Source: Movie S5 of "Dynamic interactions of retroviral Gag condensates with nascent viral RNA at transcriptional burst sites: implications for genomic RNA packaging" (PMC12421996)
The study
The authors use live-cell confocal imaging and particle tracking to study how the Gag protein of Rous sarcoma virus, a retrovirus, relates in space and time to unspliced viral RNA where that RNA is being made in the nucleus.

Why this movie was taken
To look at Gag and viral RNA early after switching on viral expression. A quail fibroblast line (QT6) carries a doxycycline-inducible modified provirus whose unspliced RNA contains 24 MS2 stem-loops; this cell was induced for about 2 h. Green: YFP-tagged MS2 coat protein, which binds the stem-loops; it carries nuclear import and export signals, and unbound protein can give diffuse green. The authors take the brightest green RNA focus in a nucleus as the transcription site. Red: Gag-SNAPTag labelled with JF549. Circles mark the tracked RNA (green) and Gag (red) foci; lines are their tracks. No nuclear outline is labelled in the frames shown. Single cropped view, about 1 frame per second; the printed clock runs to 5 min 43 s. Scale bar 0.5 µm.

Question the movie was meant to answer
How do the positions of the tracked Gag and RNA foci, the distance between them and their brightness behave over time?

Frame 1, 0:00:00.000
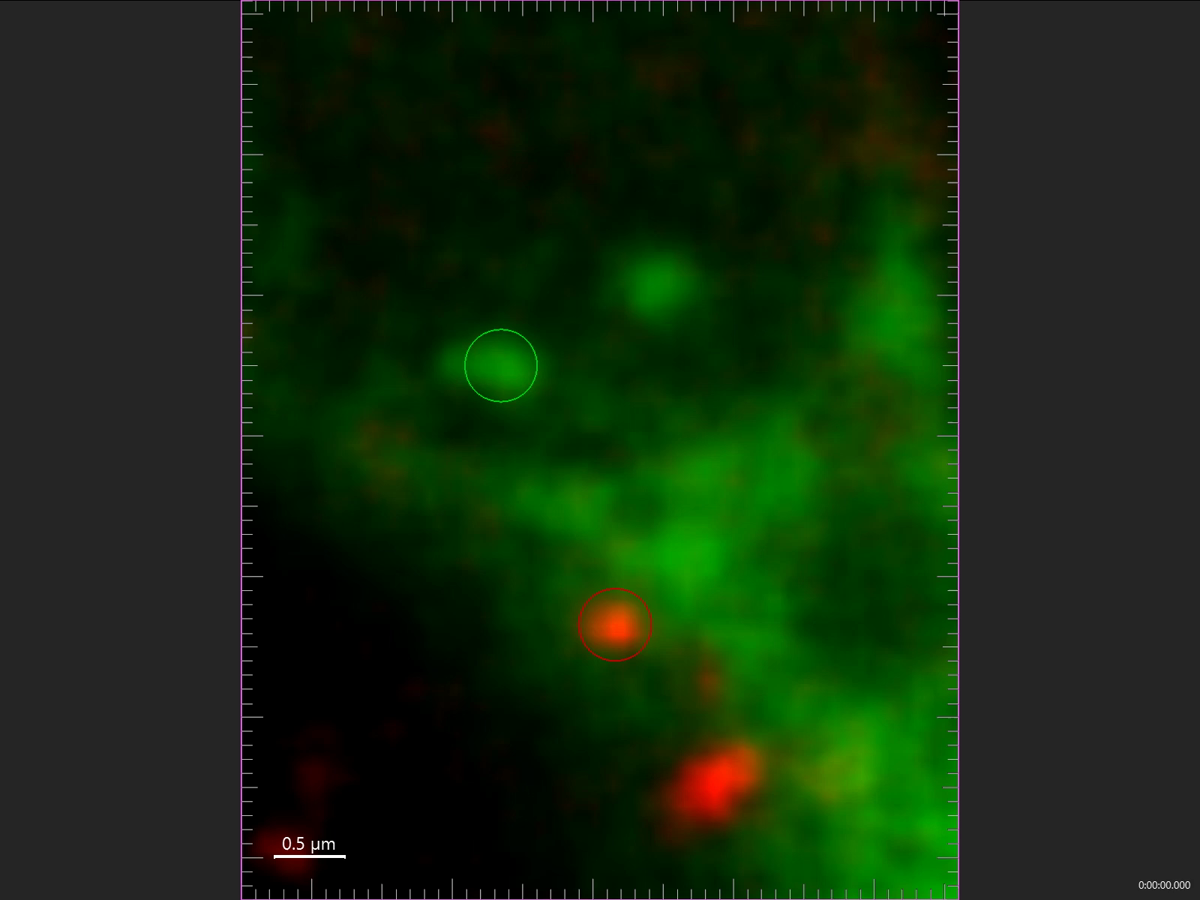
About two hours after doxycycline, this QT6 cell holds both partners of a packaging complex, but the tracked pair is still apart. RNA polymerase II transcribes the integrated provirus, and the unspliced transcript serves as both Gag's mRNA and the genome to be packaged. Gag, made in the cytoplasm, is known from other work to enter the nucleus through import signals in its matrix and nucleocapsid regions and leave by CRM1. Nucleocapsid binds the RNA packaging signal, so Gag could select genomes where they are made.

MS2 coat protein gathers on the stem-loops, so a compact focus reports several RNAs, or one RNA carrying many copies. The tracked RNA focus is modest, with a comparable untracked focus about 1.2 µm away; this frame alone cannot show which, if either, is the transcription site. The surrounding haze is probably largely unbound coat protein. The tracked Gag focus sits about 2 µm from the RNA, at the edge of that haze, with some coat-protein signal overlapping it, which could be bound RNA or just background. A larger Gag cluster lies beyond. Without a nuclear outline, Gag's compartment is uncertain. The movie will test whether Gag approaches and stays with the RNA.

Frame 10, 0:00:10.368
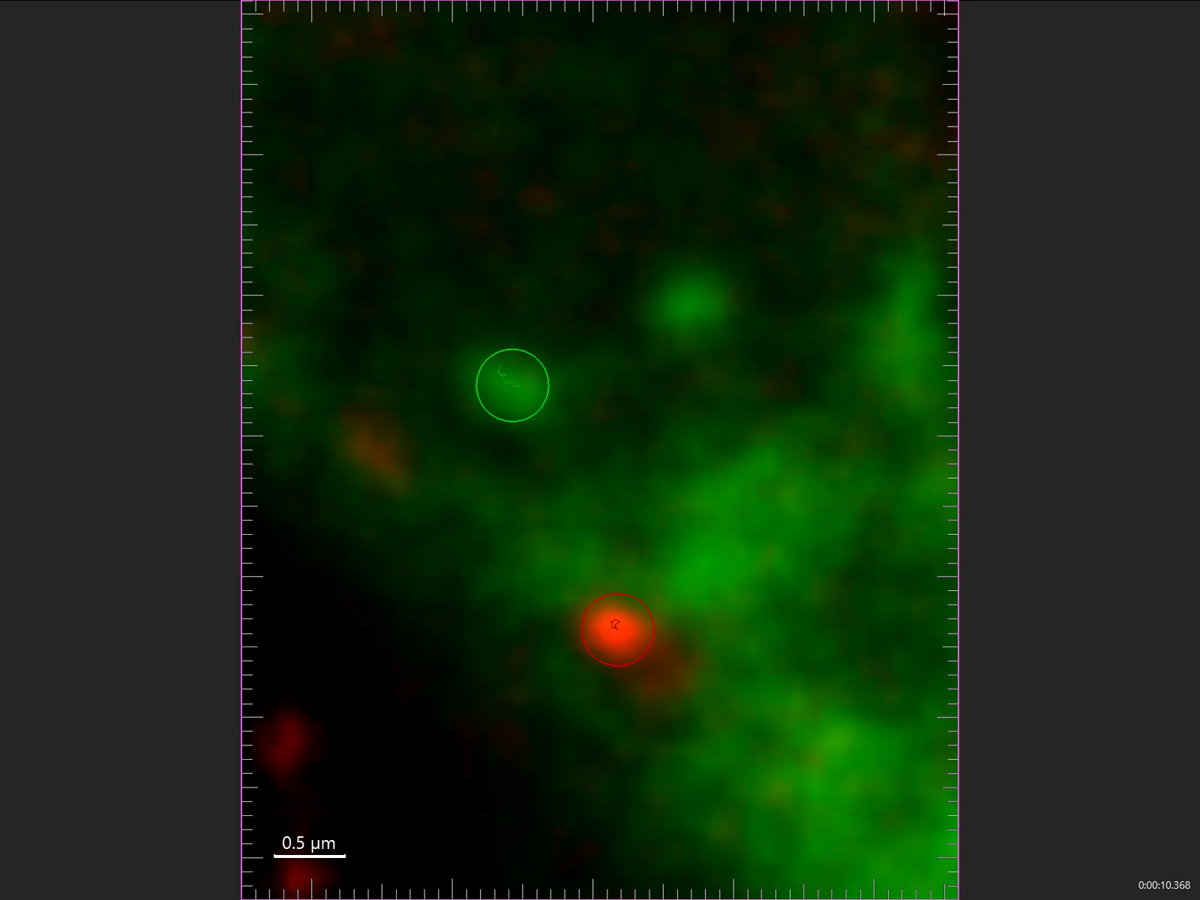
The tracked Gag focus holds its place, shifting only about 0.03 µm in ten seconds. A particle free to diffuse would normally wander much further, so it is probably tethered or caged. Its brightness flickers from second to second and happens to end on a peak, so a lasting gain of Gag is not shown. The larger Gag cluster moves toward it and fades within about seven seconds, leaving a faint patch against the focus. Gag multimerizes, so material may be joining the focus, but the cluster could equally have left the focal plane.

The RNA focus shifts about 0.16 µm, and its untracked neighbour moves roughly 0.25 µm in a similar direction. That shared motion suggests the nucleus or its chromatin carries both foci, rather than RNA seeking Gag. Separation therefore falls only slightly, to about 1.85 µm, with no contact. Because Gag does not share this motion, it may be anchored to something else, possibly outside the nucleus.

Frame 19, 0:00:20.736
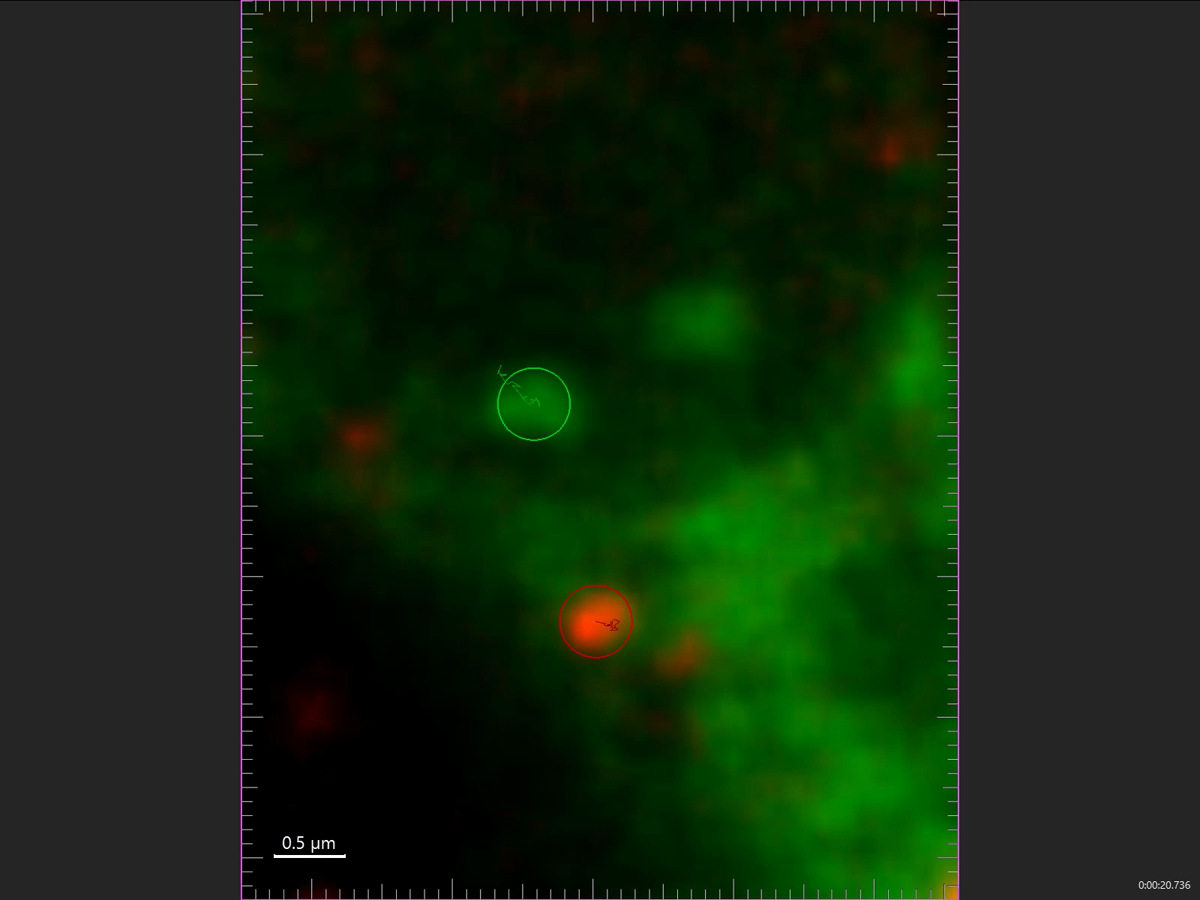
The RNA and Gag foci draw closer, from about 1.85 to 1.57 µm, but stay well apart. The RNA focus makes most of its 0.2 µm move within about three seconds, then jitters locally, as a chromatin-tethered or crowded RNA assembly might. Its untracked neighbour again shifts partly the same way, so some of the approach is probably shared nuclear or chromatin motion rather than Gag-directed transport.

The Gag focus now drifts about 0.16 µm, mainly sideways relative to the line joining the pair. It is therefore less fixed than it first seemed, though still confined. Its signal dips and recovers within seconds, which could be a small change in depth rather than loss and gain of Gag.

The faint Gag patch is now a separate spot about 0.65 µm away, without merging in this interval. That weakens my earlier suggestion that its material was joining the focus; passing nearby fits better. Ten seconds of approach could also be chance.

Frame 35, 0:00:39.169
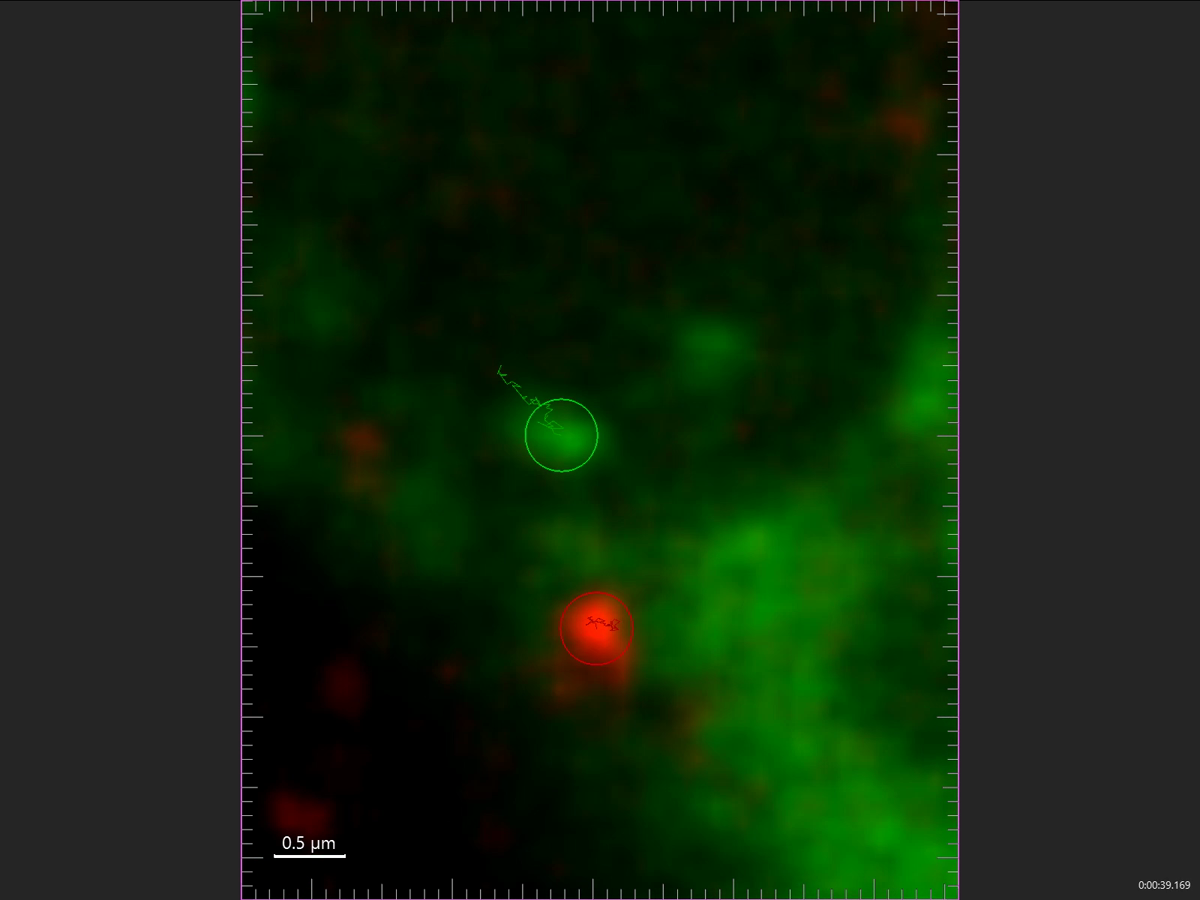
The RNA focus keeps closing on Gag, from about 1.6 to 1.4 µm, and it is the RNA that moves. It shifts about 0.3 µm, including a backward hop and return of nearly 0.2 µm in the last several seconds, so jitter overlies a slower drift. Its untracked neighbour drifts about 0.2 µm in a similar direction, leaving the two RNA foci about 1.2-1.3 µm apart. This strengthens the case for a shared carrier, probably chromatin or the whole nucleus, over Gag pulling in one RNA.

The Gag focus shifts by only 0.04 µm net, again as if tethered or caged. Its overlapping coat-protein signal weakens while Gag stays bright, which favours passing background or loosely associated RNA over a stable Gag-RNA complex. The separate Gag patch is lost within six seconds; faint Gag later appears against the focus on the side away from the RNA. Joining, loose clustering, or passage through the focal plane could each explain that.

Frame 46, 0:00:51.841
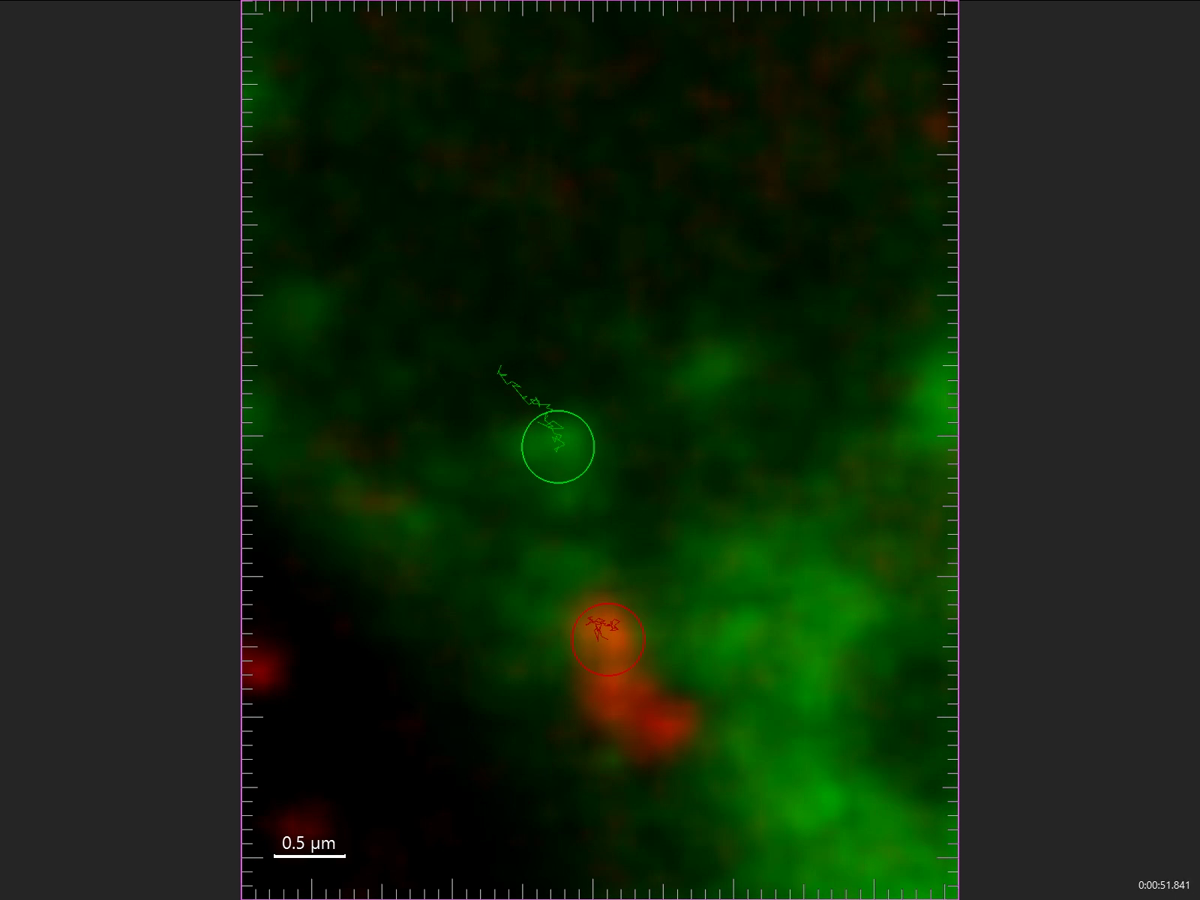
The approach nearly stalls: RNA and Gag remain 1.3 to 1.4 µm apart, so the earlier closing was not steady progress toward contact. The RNA focus moves only about 0.08 µm, consistent with tethering or crowding. After a brief brightening as the interval opens, it returns within about two seconds to its previous level and holds there. Its neighbour behaves differently, fading to about a third for some four seconds while the tracked RNA stays steady, then returning. A local change in depth, or flicker of that focus, explains this better than RNA release.

Gag behaves more like a small cluster than a lone particle. Within about two seconds an elongated Gag body extends roughly 0.7 µm from the tracked focus, away from the RNA. It then becomes a fainter separate spot and brightens again beside the focus. The focus dims whenever this body is strongest, which could mean a linked assembly tilting through the focal plane, or Gag units shifting within a shared compartment. Gag's apparent 0.1 µm step is probably partly the track being pulled toward this neighbour.

The RNA foci lie in a dim, rounded area bordered by brighter coat protein. If that border is the nuclear edge, as the export signal on the coat protein would lead one to expect, this Gag would be outside, but no marker confirms it here.

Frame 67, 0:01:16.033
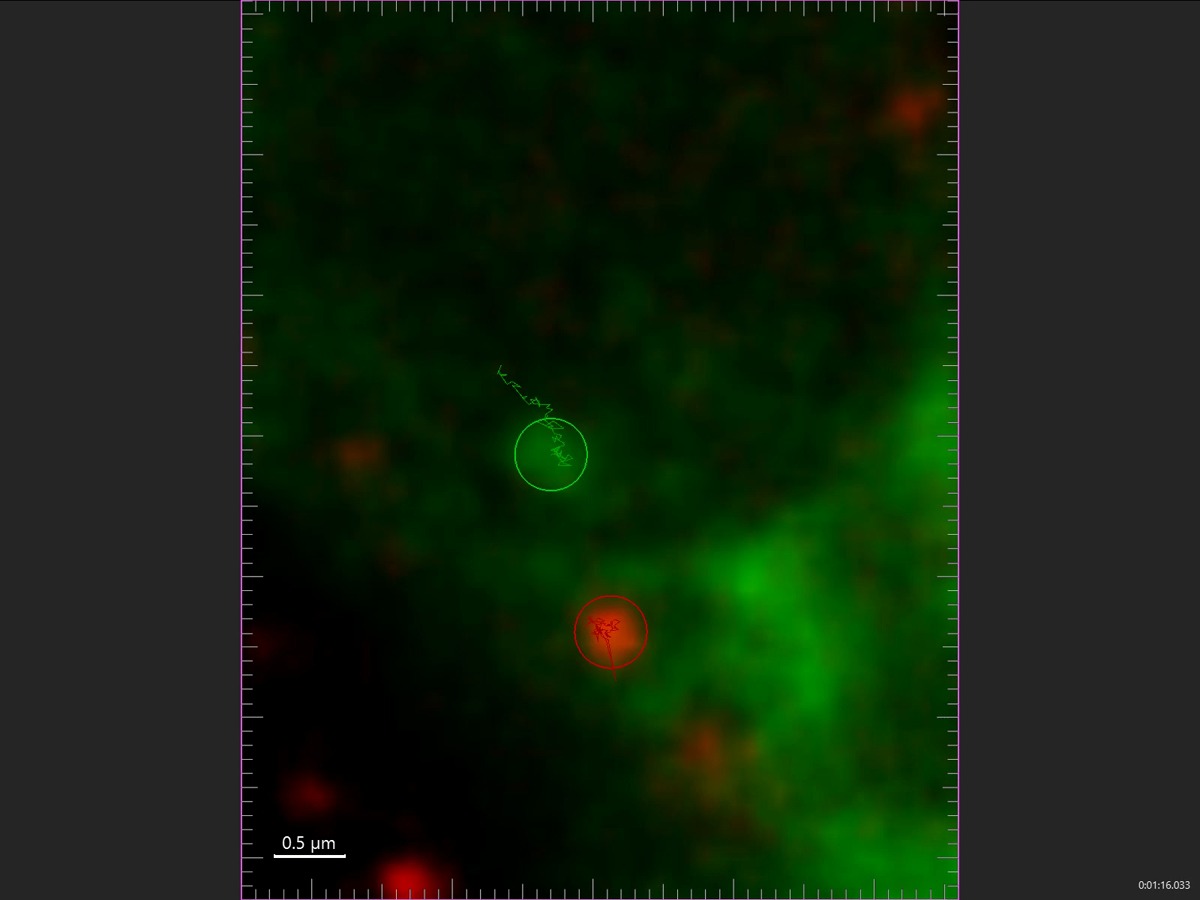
The RNA and Gag foci hover between about 1.2 and 1.3 µm apart, dipping to 1.17 µm and reopening to 1.3 µm, so the approach has largely paused and there is still no sign of capture. Each jitters within about 0.1 to 0.2 µm, consistent with confinement. Gag's single spike in the track, away from the RNA, is a one-off jump of the tracking onto its neighbour.

The tracked Gag focus and the larger Gag body brighten in near opposition, swapping every few seconds, while the untracked RNA focus tends to be visible with the body and fades when the tracked Gag is strong. Gag exchange should not affect RNA, so the two sets probably lie at different depths, with small shifts in the cell or focal plane favouring one or the other.

The Gag body also moves from about 0.7 to just over 1 µm away, which weakens my linked-assembly idea. The dim, rounded RNA-containing area now has a sharper border, with Gag at or beyond it. In a companion movie with the nucleus stained, the coat-protein-rich haze lies outside the nucleus, so the border is probably the nuclear edge, though it is unmarked here.

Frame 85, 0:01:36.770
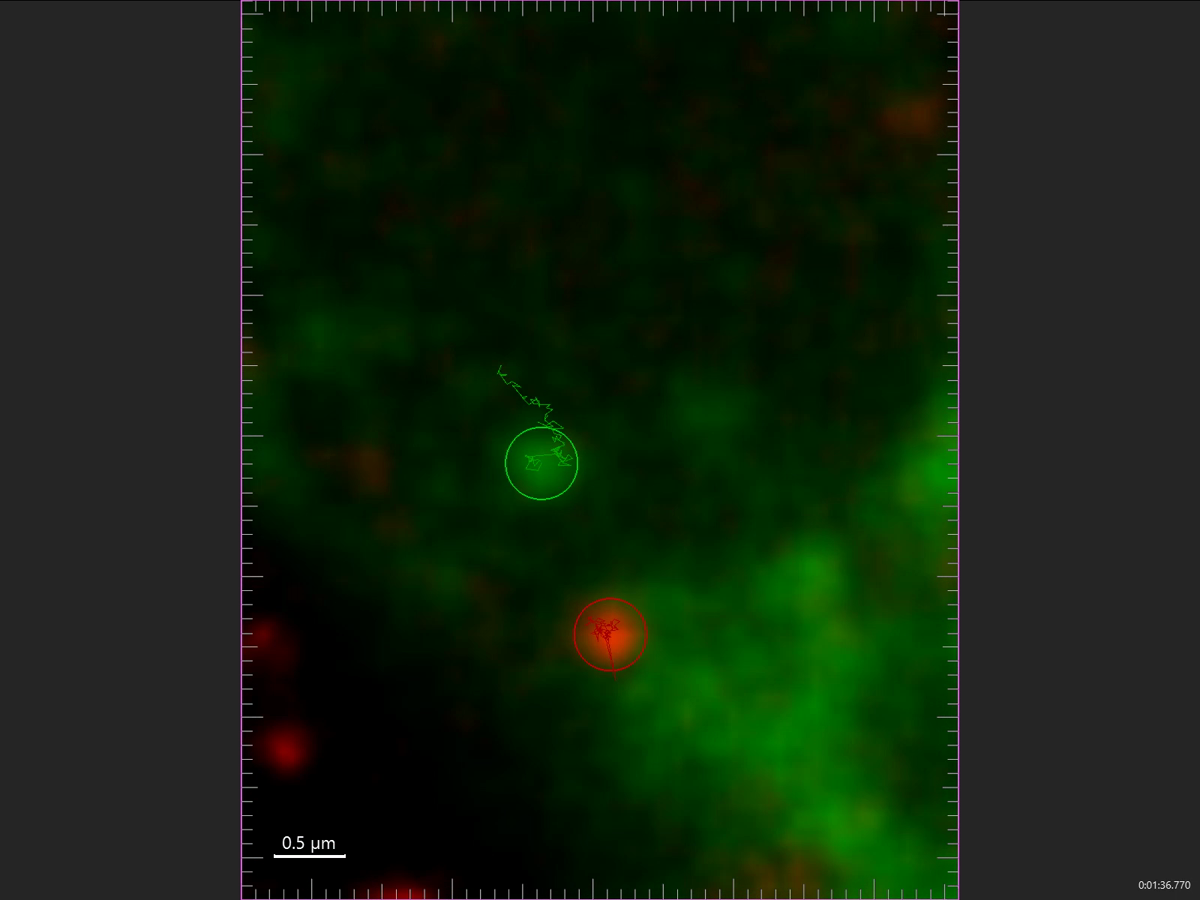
The tracked RNA and Gag foci keep their separation, about 1.3 µm throughout, so two confined particles are neighbours without visible contact. Early on the RNA focus makes a sideways hop of about 0.2 µm, then jitters around its new position, as a locus or RNA assembly might when its crowded or tethered surroundings relax. Gag stays within roughly 0.05 µm and does not follow, so the two show no sign of being physically coupled.

The larger Gag body nearly vanishes for about three seconds, then shows up farther off, its distance growing from about 1.1 to 1.8 µm in some six seconds before it weakens near 2 µm at the limit of the view. It may have moved out of and back into focus, or a second body may have replaced it. The tracked Gag stays bright meanwhile, so focus and body are probably separate particles, with only the focus held in place.

The untracked RNA focus reappears faintly, still about 1.2 µm from the tracked one, as expected of sites on a shared scaffold. It still strengthens when the larger body does, but the tracked Gag no longer fades in exchange, which weakens my earlier idea that they occupy alternating depths.

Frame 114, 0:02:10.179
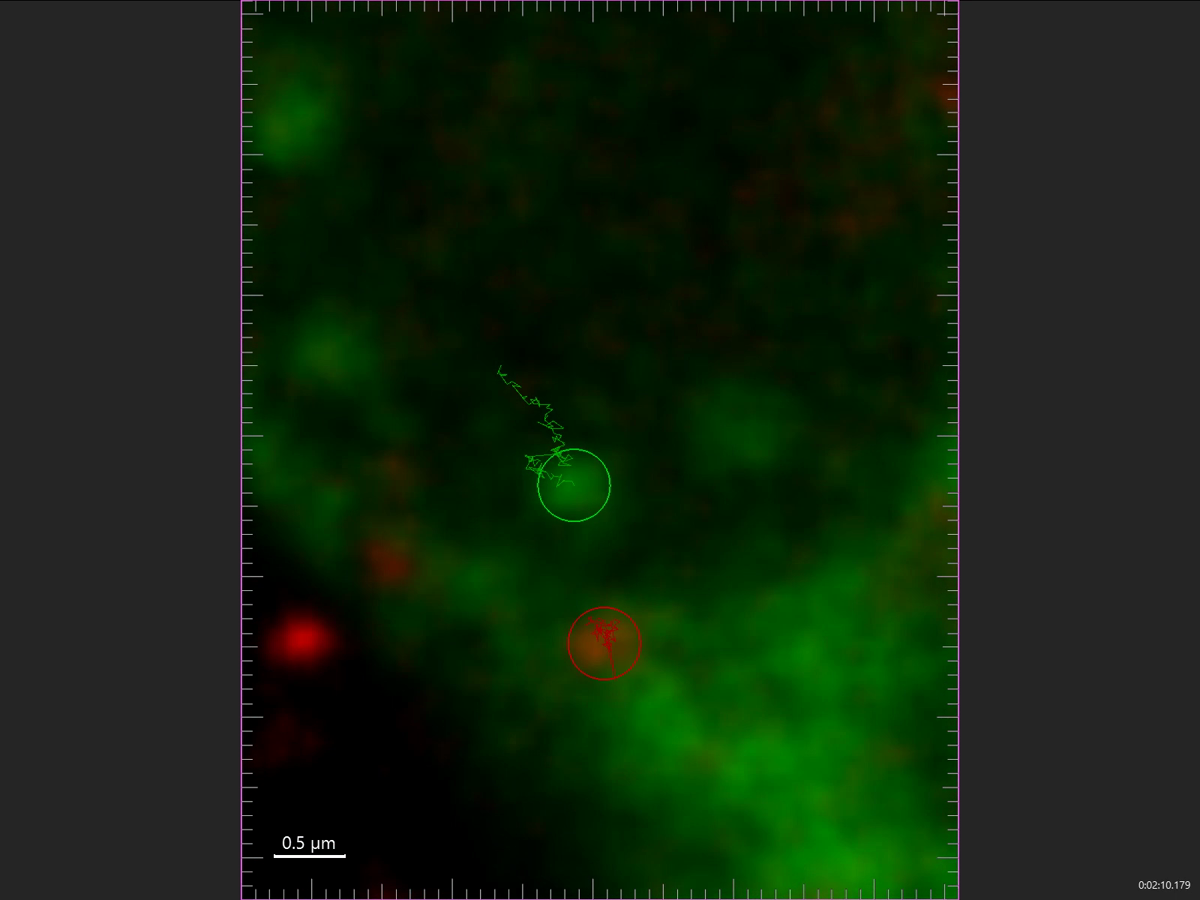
The RNA focus resumes its approach, but its motion again looks carried rather than directed at Gag. For about 15 seconds it only jitters, near 1.3 µm from Gag. It then shifts toward Gag in small steps, leaving the pair about 1.15 µm apart, still without contact. The untracked RNA focus ends displaced by a similar 0.3 µm in nearly the same direction, keeping about 1.25 µm between the two RNAs. Shared chromatin or nuclear motion explains that most simply.

Gag stays within about 0.1 µm, so it is probably held by something outside that carrier. It remains bright for most of the interval, then dims as two further coat-protein patches become clearer. A slight change in depth could do both, so this is not evidence of Gag disassembly or new transcription.

The dim RNA-containing area now has a clearer rim of coat protein, with Gag on it. That fits Gag at the nuclear edge or in adjacent cytoplasm, though the rim remains unmarked.

